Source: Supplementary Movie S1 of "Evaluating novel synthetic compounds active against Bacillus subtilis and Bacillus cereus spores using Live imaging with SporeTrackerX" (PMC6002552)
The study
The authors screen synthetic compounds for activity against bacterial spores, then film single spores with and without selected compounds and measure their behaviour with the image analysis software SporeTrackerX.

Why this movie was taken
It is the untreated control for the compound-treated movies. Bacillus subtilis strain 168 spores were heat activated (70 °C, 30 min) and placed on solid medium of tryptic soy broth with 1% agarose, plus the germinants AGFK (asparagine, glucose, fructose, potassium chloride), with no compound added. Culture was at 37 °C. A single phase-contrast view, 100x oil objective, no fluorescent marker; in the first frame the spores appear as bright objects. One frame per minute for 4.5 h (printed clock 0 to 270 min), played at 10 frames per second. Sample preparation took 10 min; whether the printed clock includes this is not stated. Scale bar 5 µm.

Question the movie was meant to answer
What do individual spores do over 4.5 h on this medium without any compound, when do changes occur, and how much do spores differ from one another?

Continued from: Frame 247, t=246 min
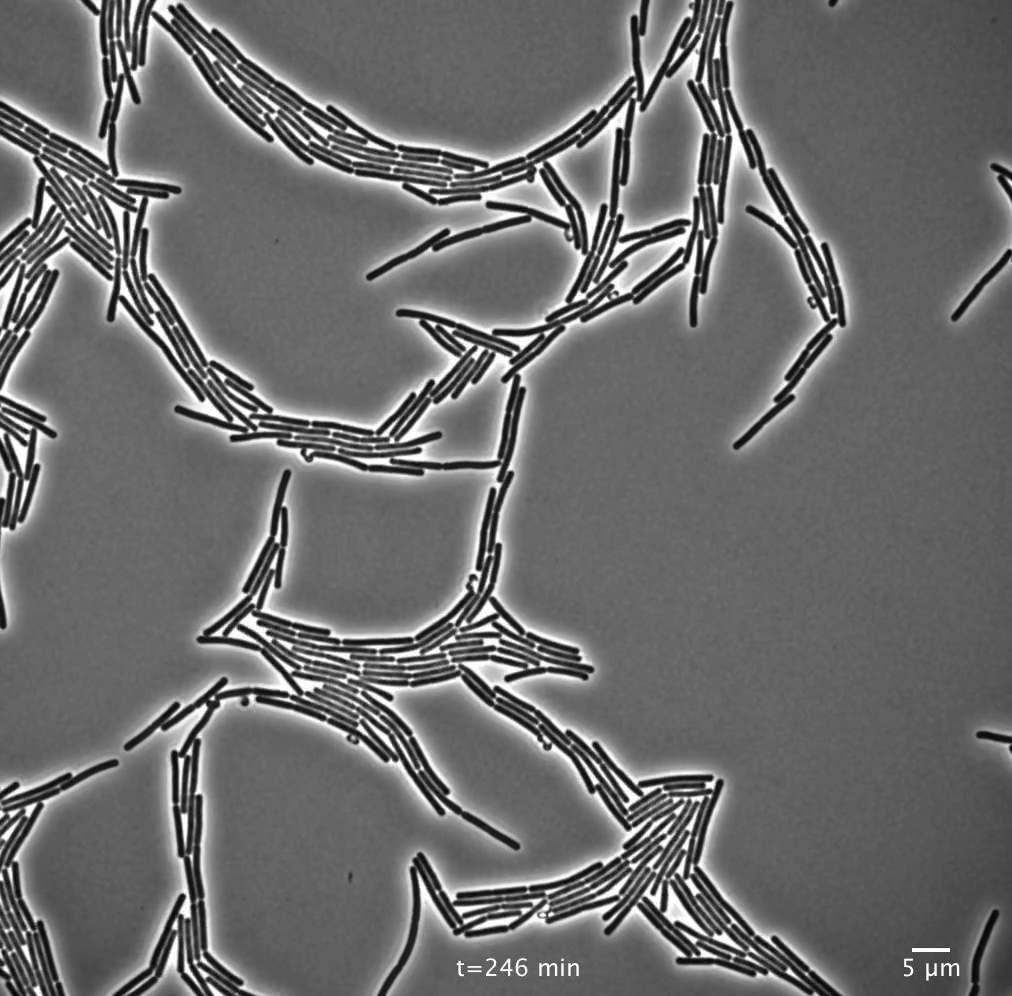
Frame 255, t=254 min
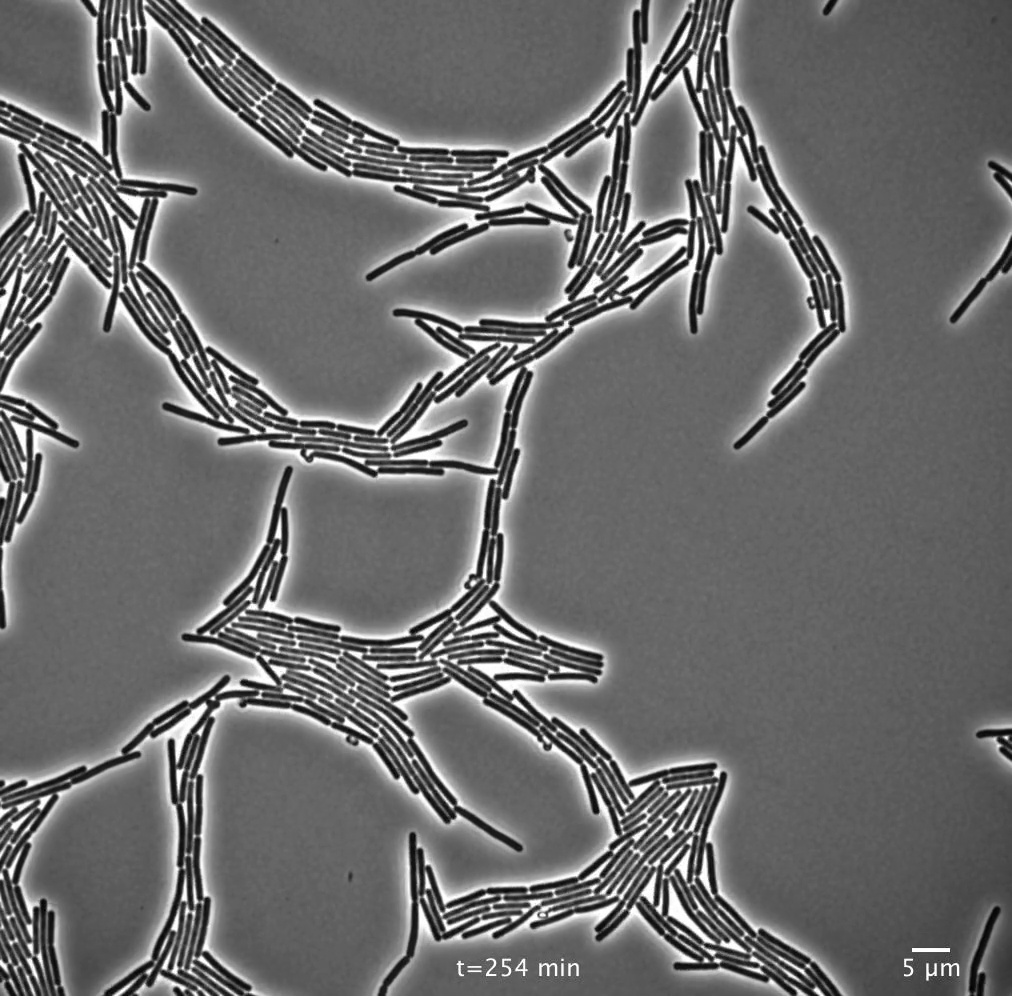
Growth and septum release are now merging separate lineages into continuous rafts of parallel rods. Where the central lineage meets the two smaller ones at its lower left, their touching stacks close most of the gap between them by 253-254 min, forming one lower-central raft roughly eight to ten cells wide. Stiff rods pressed together by elongation tend to align, so growth and contact probably explain this without motility or signalling. The upper chain, once a single file, also packs into a tighter band.

The separated pieces are also getting shorter, with a median near 6.6 µm against about 8 µm at 246, because septa are now released faster than cells elongate.

Joints still yield where load builds. The vertical chain shifts sideways beside the left lineage's blocked pole by 253, and a smoothly curved chain at the lower edge bends into a corner at about the same time, probably at a septum. At the lower left, two facing poles slip past each other instead of stopping.

Several free tips, including the right-hand arm's, hardly move while overlaps increase behind them. This supports growth being absorbed by sliding, so tip advance would underestimate it.

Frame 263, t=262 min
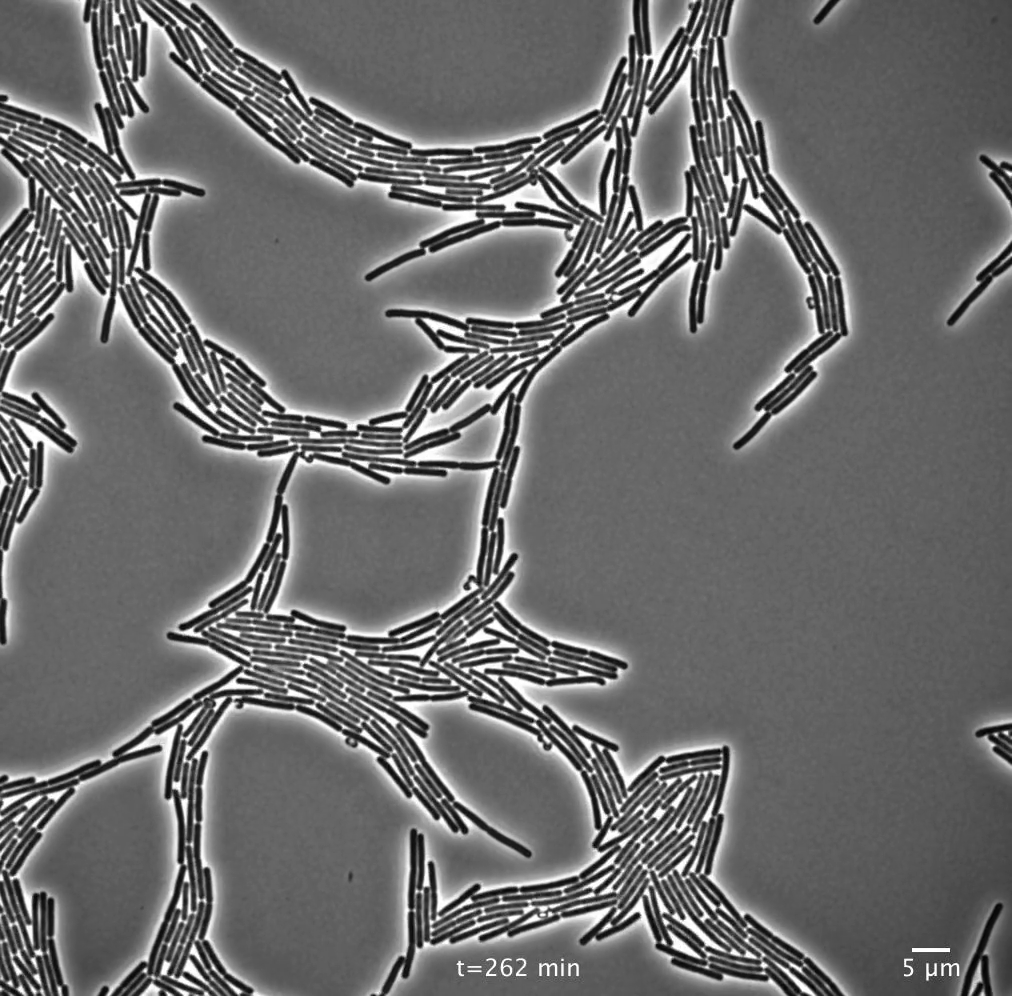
Elongation is now joining the lineages into a network, with contact turning growth into sliding. The lower-central raft's upward arm reaches the left lineage beside its old coat by about 259-260 min. The left lineage's short free branch meets the vertical chain by 262, so this loop of rods encloses a patch of agarose. The vertical chain's upper end, nearly head-on to the raft above at 254, slides into line with it. Where the slipping poles met at lower left, overlap grows from about 2 to 6 µm, as expected if both sides lengthen.

The lower-edge chain that formed a corner by 254 is offset by 262, supporting the idea that its bend lay at a septum. The tips of the right-hand and left-pointing arms remain nearly still, probably held by friction or adhesion to the agarose, while their joints overlap further.

Across about 250 straight, unbroken cells, length doubles roughly every 34 min, compared with 30 min around 217-236. Growth is therefore slowing modestly, perhaps as nutrients or oxygen fall within the crowded rafts, though the movie does not measure either.

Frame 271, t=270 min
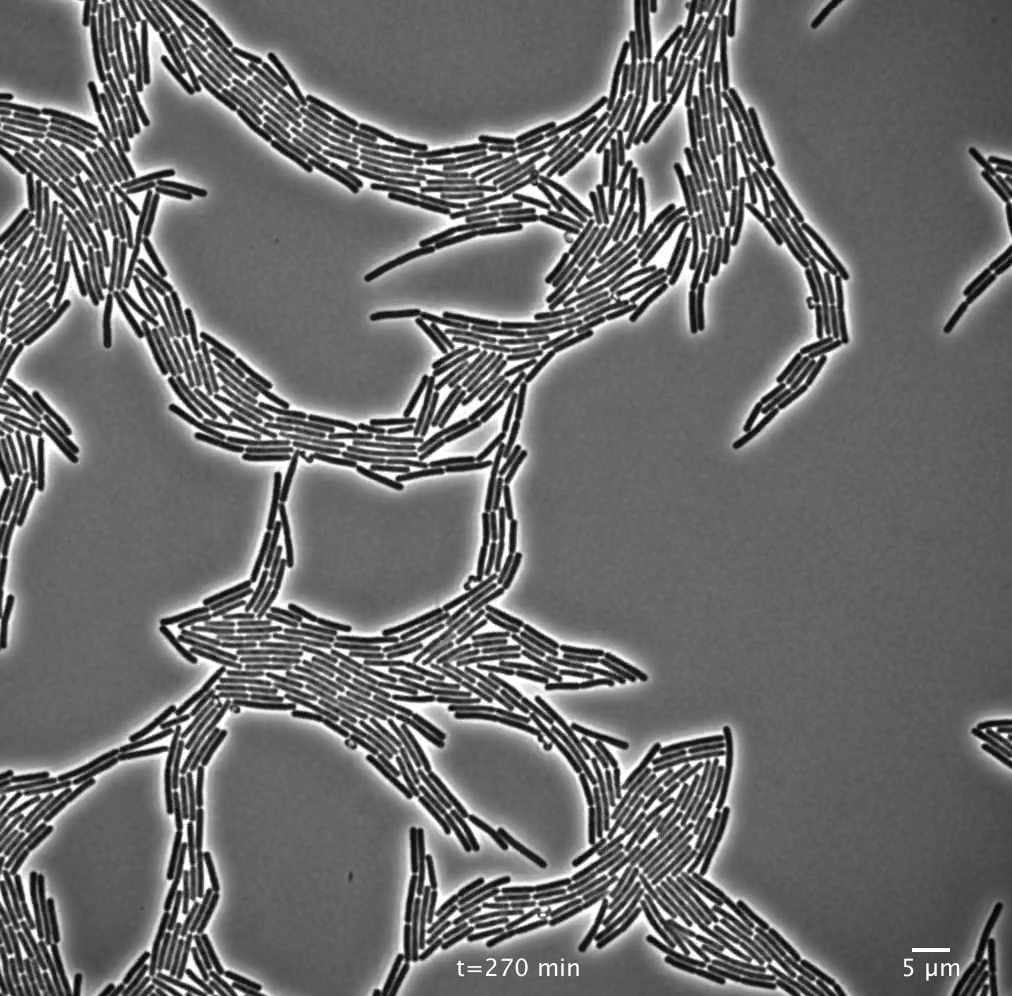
The cells are still growing and dividing vegetatively at the end of the movie, and continued elongation packs their lineages into wider rafts. In the lower-central raft, the downward arm's end piece becomes two offset cells by about 269 min, with nothing touching its tip. Autolysins had probably thinned that septum until growth completed separation. Growth has slowed modestly: about 280 straight, unbroken cells double roughly every 35 min, compared with 30 around 217-236. Separated pieces have also shortened, to a median near 5.6 µm from 6.6 µm at 262, so septum release still outpaces elongation.

Where the left lineage's branch meets the vertical chain, the chain becomes offset around 266, probably because blocked growth loads its joints. The right-hand tip remains nearly still as cells overlap behind it, but the lower-central raft's rightward point advances 2-3 µm, so resistance varies between tips.

No cell shows a phase-bright forespore or clear lysis. The thirteenth spore is still recognisable among the rods, a bright core inside a dark outline, unmoved and without outgrowth. Halos from the packed cells lift its brightness, but it is most probably still dormant. The untreated control thus ends with 12 of 13 followed spores grown into dividing lineages and one apparently unresponsive for the whole 270 min.

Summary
A dormant *B. subtilis* spore waits in a dry, Ca-DPA-filled state until nutrients trigger its receptors. It then rehydrates, rebuilds its metabolism, breaks its coat and grows. Here 12 of 13 followed spores were fully phase-bright at 0 min and one was already dimming. Twelve were dark by 24 min, two of them by 6, as expected when Ca-DPA leaves and water enters. They then stayed compact through a ripening pause, enlarging only slowly. Probably they were restoring energy, RNA and protein synthesis, which phase contrast cannot show.

Outgrowth began around 55-58 min, and all 12 had broken out of their coats by about 104. The rods lengthened into linked chains, doubling about every 22-26 min. Notches appeared at joints from about 155 min and the first joint parted at 166. Probably autolysins thinned the shared walls, and growth then bent and parted the chains. Sliding and contact packed the cells into parallel rafts that linked several lineages by 270 min. Late growth slowed modestly, from a doubling time near 30 min around 217-236 to 35 at the end, and separated pieces shortened from about 10 to 6 µm. No forespores or clear lysis appeared.

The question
The movie answers clearly for early events and partly for later ones. Without compound, 12 of 13 spores germinated, grew out and formed dividing lineages. Darkening spanned roughly 20 min and outgrowth about 45 min (from 55-58 to 102-104), so ripening added more variation than the wait to germinate. Later size differences mostly preserved these delays. The remaining spore kept a bright core in a dark outline to 270 min, although halos from crowded neighbours make its late brightness less certain; it was most probably still dormant.

Division is only partly answered: joints part from 166 min, but septa must have formed earlier. Thirteen spores in one view, and a possible 10 min clock offset, limit generalisation; one spore was already germinating when imaging began.

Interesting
1. Plumper spores grew out first, although size did not predict germination order. Larger stores of protein or RNA might shorten ripening. Confidence is low to moderate, with 12 cells and possible tilt or focus effects. Measure size, darkening and outgrowth in hundreds of spores, with a translation reporter.

2. Many joints sharpened over minutes, then became offset within about a minute, even in untouched arms. Slow wall cutting may end in mechanical failure. I am confident of the sequence, less of the cause. Film *lytE* and *lytF* mutants with a membrane dye on agarose of different stiffness.

3. Some free tips stayed almost still from 236 to 270 min while cells overlapped behind them, yet another point advanced several micrometres. Adhesion or friction may vary between tips, so growth goes into sliding. I am confident of the stillness but not of its cause. Track individual cells while varying agarose concentration, and test matrix mutants.

